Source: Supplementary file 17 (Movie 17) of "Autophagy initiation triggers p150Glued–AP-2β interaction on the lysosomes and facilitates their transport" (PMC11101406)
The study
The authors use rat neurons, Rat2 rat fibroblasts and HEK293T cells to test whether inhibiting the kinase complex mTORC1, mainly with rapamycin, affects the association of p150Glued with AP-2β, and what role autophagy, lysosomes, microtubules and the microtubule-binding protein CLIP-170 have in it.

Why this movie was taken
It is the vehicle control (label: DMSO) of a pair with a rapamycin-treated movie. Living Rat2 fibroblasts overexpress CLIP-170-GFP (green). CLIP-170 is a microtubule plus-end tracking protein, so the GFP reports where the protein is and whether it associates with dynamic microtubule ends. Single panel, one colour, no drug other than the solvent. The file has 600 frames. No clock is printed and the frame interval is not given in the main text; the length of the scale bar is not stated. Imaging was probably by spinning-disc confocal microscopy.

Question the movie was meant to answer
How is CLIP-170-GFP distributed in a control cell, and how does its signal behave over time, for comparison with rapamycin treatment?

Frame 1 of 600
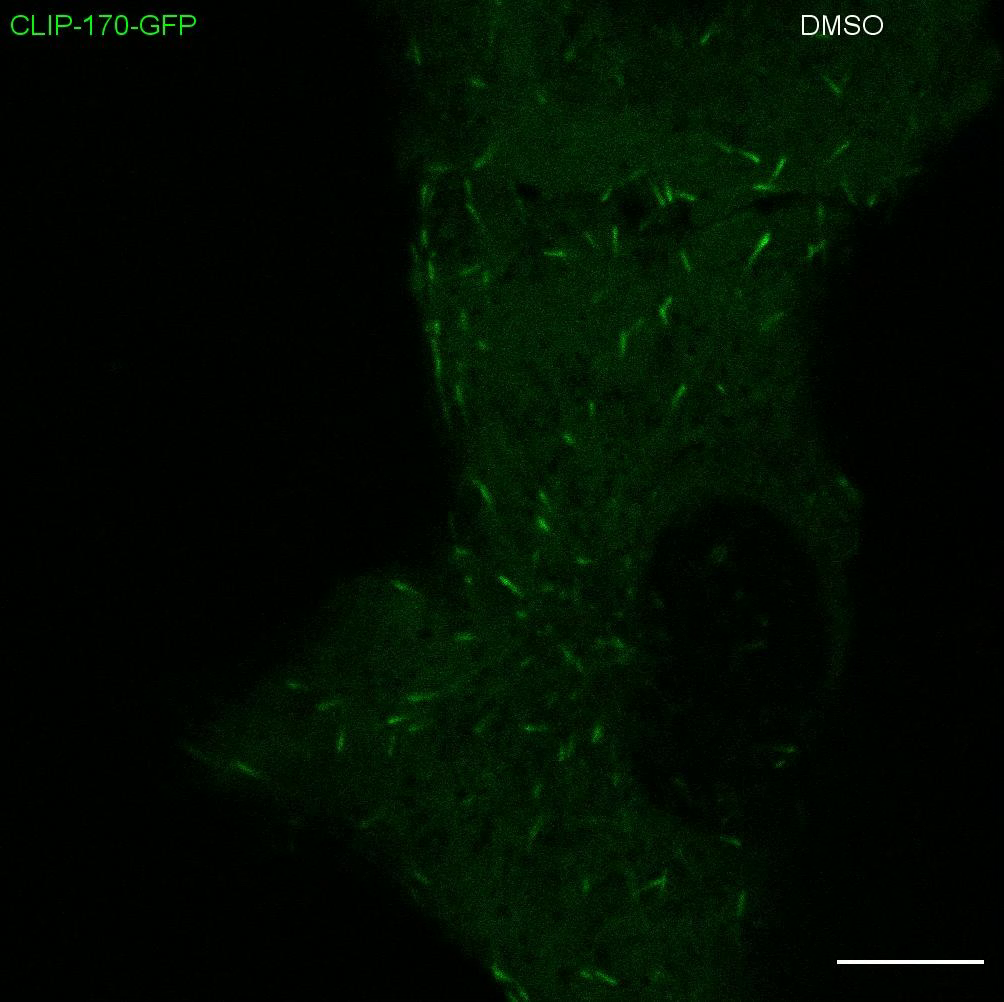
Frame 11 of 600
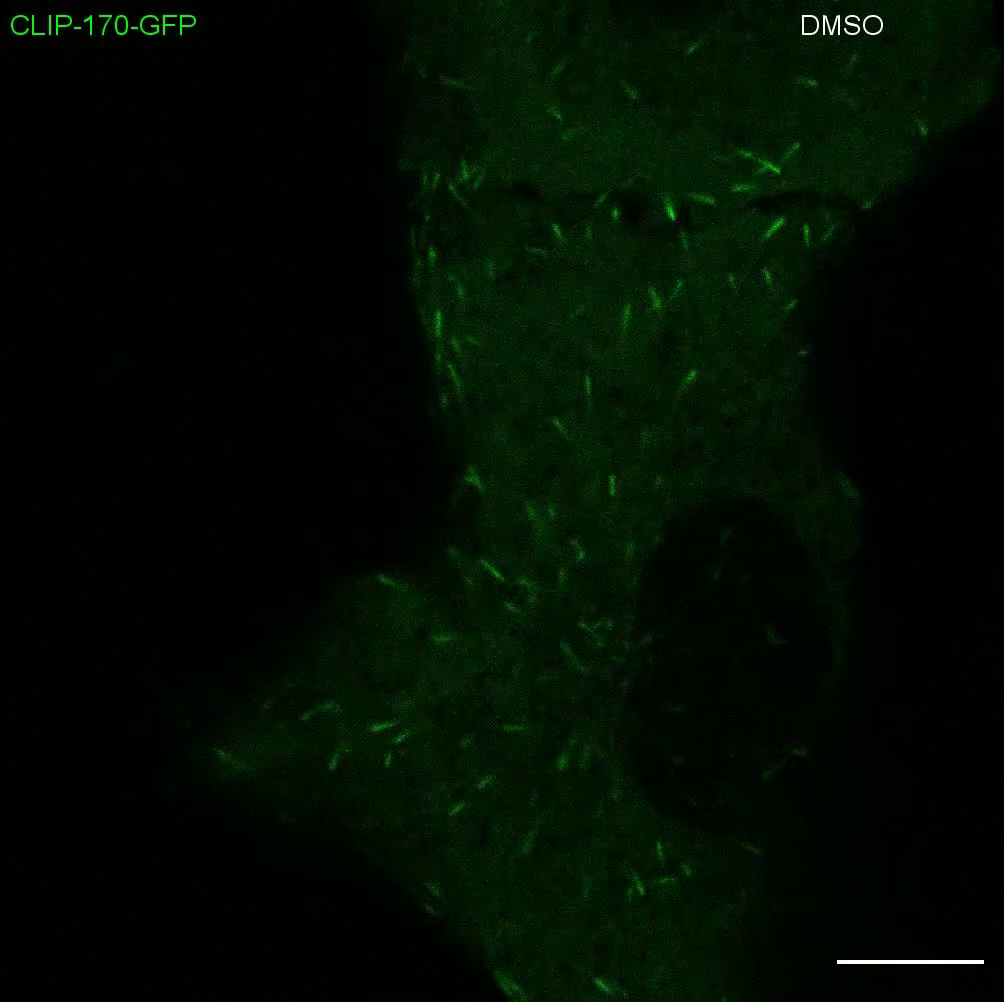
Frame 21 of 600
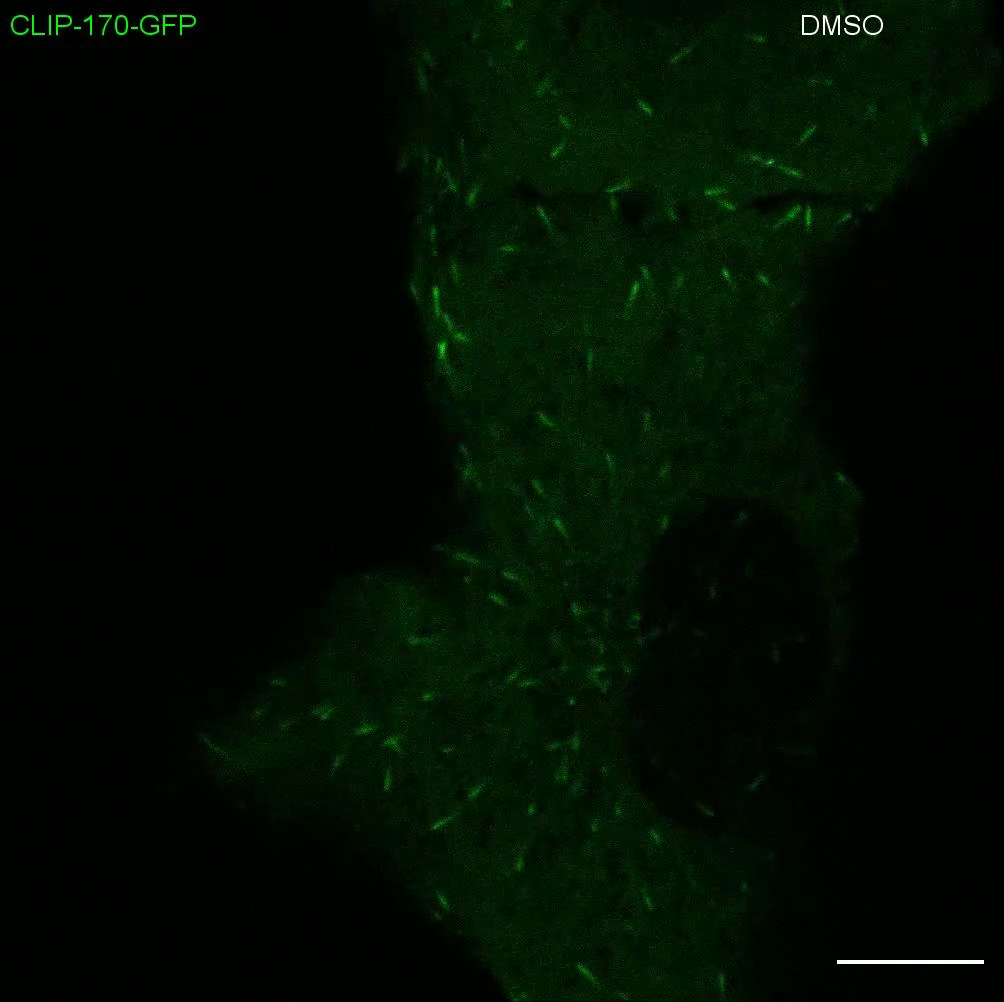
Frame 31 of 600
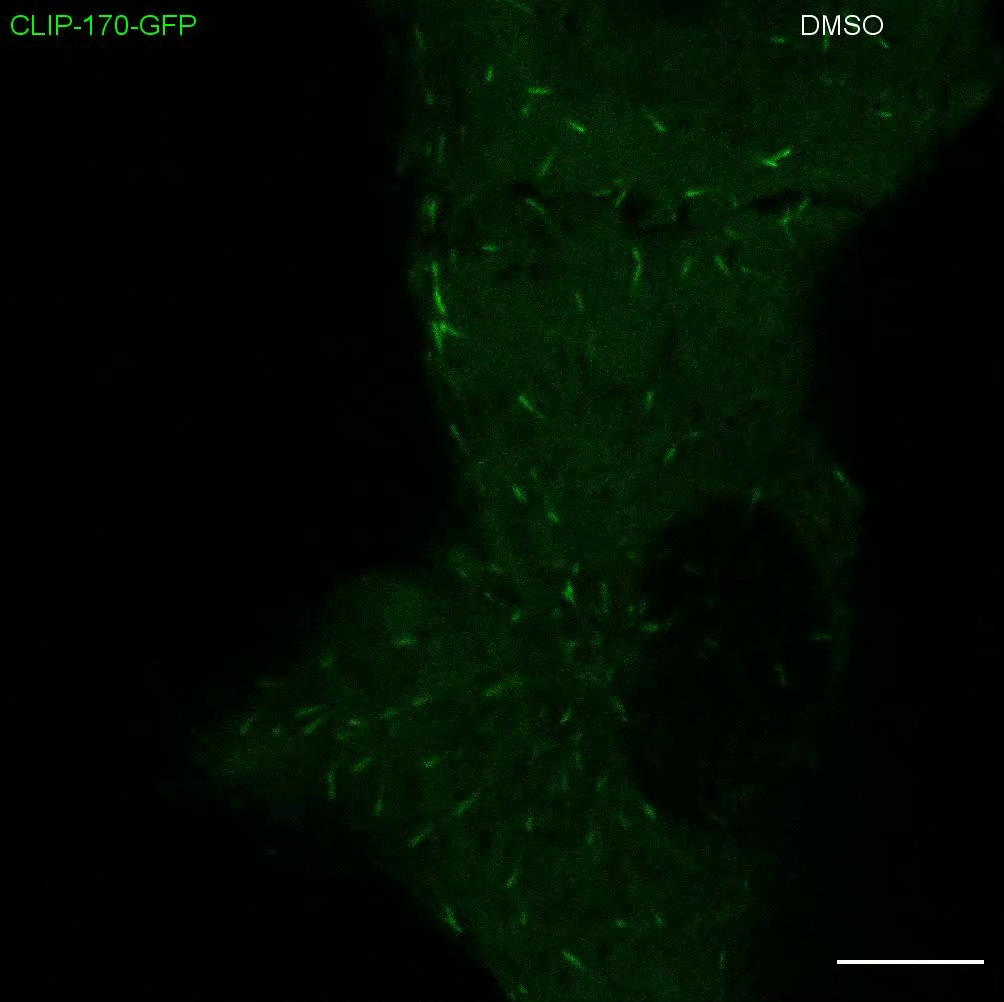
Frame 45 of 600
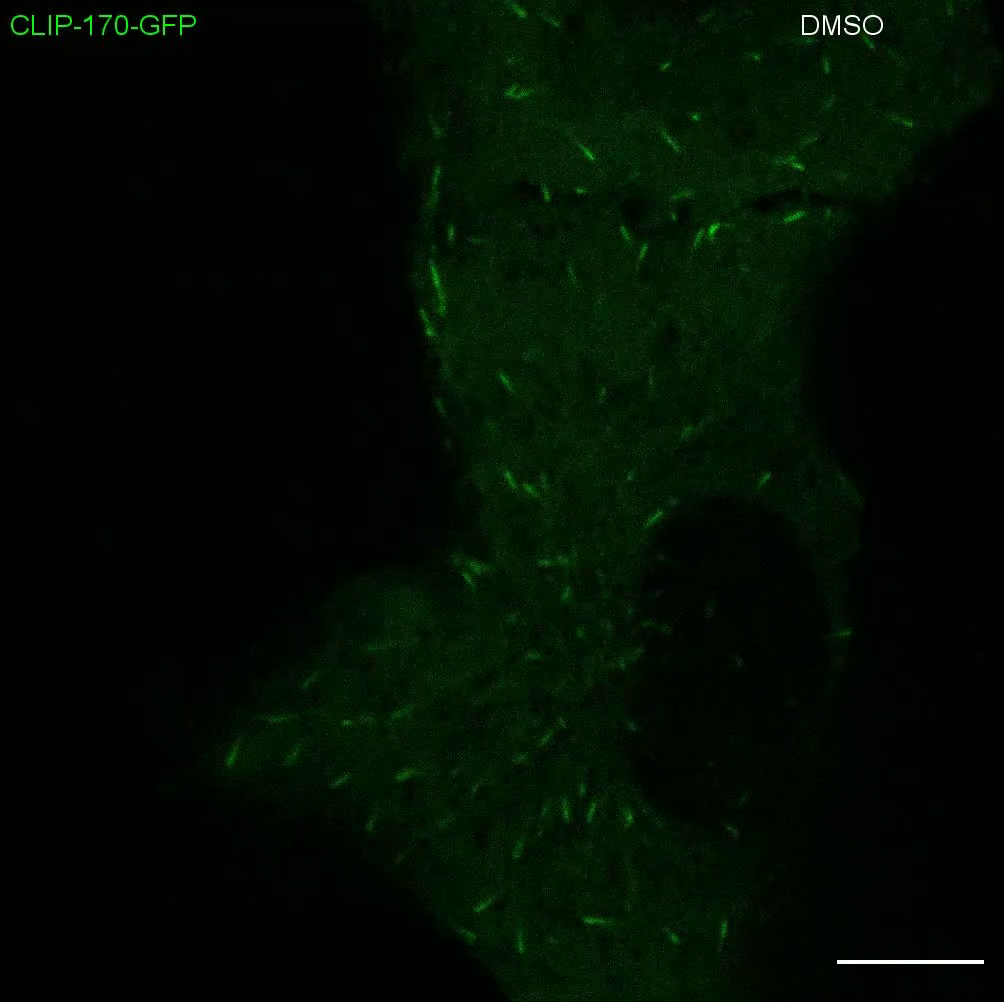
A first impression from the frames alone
CLIP-170 comets become slower, shorter, dimmer and fewer in the vehicle control. Seen: long bright dashes fill the lower cell in frames 1-75, while frames 479-599 show mostly short dim ones. The notes measured fewer comets per frame, about 40% less advance per frame (mostly before frame 250) and only about a sixth loss of cytosolic signal. Known: comet length scales with growth speed and the lifetime of binding sites, so slowing should also shorten comets. Inference: microtubule growth itself declines, from light damage, cooling, solvent, altered tubulin supply or settling after medium change. Bleaching alone cannot slow comets. This matters because a rapamycin effect on CLIP-170 would be read against a moving baseline.

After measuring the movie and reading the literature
Microtubule tips slow down during three-minute imaging
In a solvent-control movie of two fibroblasts filmed for three minutes, the glowing tips of growing microtubules lose about a third of their speed and length, and clear slowing also appears in three of four other movies with trackable tips, so it is probably an effect of imaging (light stress is likely but untested) rather than of the solvent.

CLIP-170 marks growing microtubule ends, so each moving dash reports the growth of one microtubule. The first reader said that in the DMSO control these comets become slower, shorter, dimmer and fewer. They do. The cause is not established: the files contain no light-dose series, temperature log or unexposed cell.

Over 3 min (600 frames at 0.3 s) median speed fell from 0.330 to 0.218 um/s across 1,873 tracks. Resampled by time block, last against first 150 frames, speed fell to 0.68 (0.63-0.76) and corrected comet length to 0.70. Both cells in the field slowed, to 0.70 and 0.69. Detections fell 25%.

This is not bleaching alone. Dimming early frames changed neither speed nor length, and skipping alternate late frames doubled the measured step, as it should. Equally bright comets slowed in 5 of 5 brightness bins. Faulty timing cannot shorten a comet in space, and frames are not duplicated in the decoded file. Some focus shift is possible: detections over the nucleus rose from 2.0 to 4.4 and then fell to 0.8 per frame. It can affect counts, but track duration did not shorten and the thin protrusion also slowed, though on only 16 late tracks.

In other movies, all three EB3-GFP recordings slowed, to 0.79 (DMSO), 0.84 (rapamycin) and 0.77 (siCTRL). The CLIP-170 rapamycin movie was borderline, 0.92 (0.88-1.00). Thus 4 of 5 trackable movies slow clearly and 5 of 5 shorten. A nocodazole movie was untestable. A fixed binding-site lifetime fits 2 of 5 movies; in the other 3 length fell more than speed.

I infer that growth slows and that light stress is the likeliest cause, about 55%. Weak 488 nm light slowed EB1-marked growth 11% in HeLa cells, and stronger visible light slowed it more (PMC4611486). Against this, signal loss did not predict slowing: the most bleached movie slowed least. Cooling would look alike.

The paper does not report the decline. Figs S5, S6 and S7 give whole-movie means, and its rapamycin comparison is nonsignificant. A baseline drifting in both arms need not create a false effect; here the two single CLIP-170 movies drift differently, which two movies cannot attribute to drug. Fig. S7G's speed is about five times lower than mine, unexplained.

What remains new is narrow: a measured within-movie decline in Rat2 cells, a new instance of a known kind of imaging effect.

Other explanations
Bleaching or detection loss alone (under 5% for the speed): dimming control negative, brightness-matched bins 5 of 5 in the main movie. Elsewhere 1 or 2 bins do not slow (siCTRL 1.08; CLIP-170 rapamycin 1.00 and 1.02). It may explain part of the count and brightness loss.

Uneven timing or duplicated frames (under 3%): contradicted by a check parity, stated 0.3 s interval and spatial shortening. Raw timestamps were not available.

Focus shift (about 10% as the main cause of slowing; likely contributor to counts): for, over-nucleus detections rise then fall from 4.4 to 0.8 per frame; against, track duration does not shorten (1.06), spot width changes only 4%, and the thin protrusion slows. The nuclear-edge focus test was uninformative.

Stage cooling (about 15%): would slow both cells together; a 37 C chamber is stated but no log is given.

Solvent or drug timing (about 5%): treatment was 2 h, and siCTRL, with no DMSO stated in its legend, also slows.

Settling after handling or a changed tubulin pool (about 10%): cannot be separated.

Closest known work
PMC4611486 (opened in passages): nearest. HeLa cells with EB1-YFP; weak 488 nm alone slows growth from 59 to 53 um/min (11%), stronger 558 or 640 nm by up to 24-30% and 40-50%. Same: visible light slows microtubule growth, similar size. Different: controlled before/after dose design; not CLIP-170, not Rat2, not the course within one routine movie.

PMC8606533 (opened in passages): EB3 comet length correlates with growth velocity, decoration time about 2 s; both fall in nocodazole. Same: length-speed coupling. Different: no decline during imaging.

PMC8718804 (not opened; search abstract): blue light affects PC3 cell motility; general phototoxicity only.

Left as new: only the measured within-movie decline for CLIP-170-GFP and EB3-GFP in Rat2 cells.

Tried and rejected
First tracker run returned nothing and was rewritten. Nuclear-edge sharpness as focus gauge: scattered, discarded. Signal loss as light-dose proxy: did not predict slowing across 5 movies. Constant length/speed as a general rule: failed in 3 of 5. Nocodazole movie as a replicate: too few tracks. Track-level p values are not relied on, because comets are not independent; time-block resampling replaced them. Searches in checks listed no report of CLIP-170 slowing within a movie; ten searches were not exhausted.

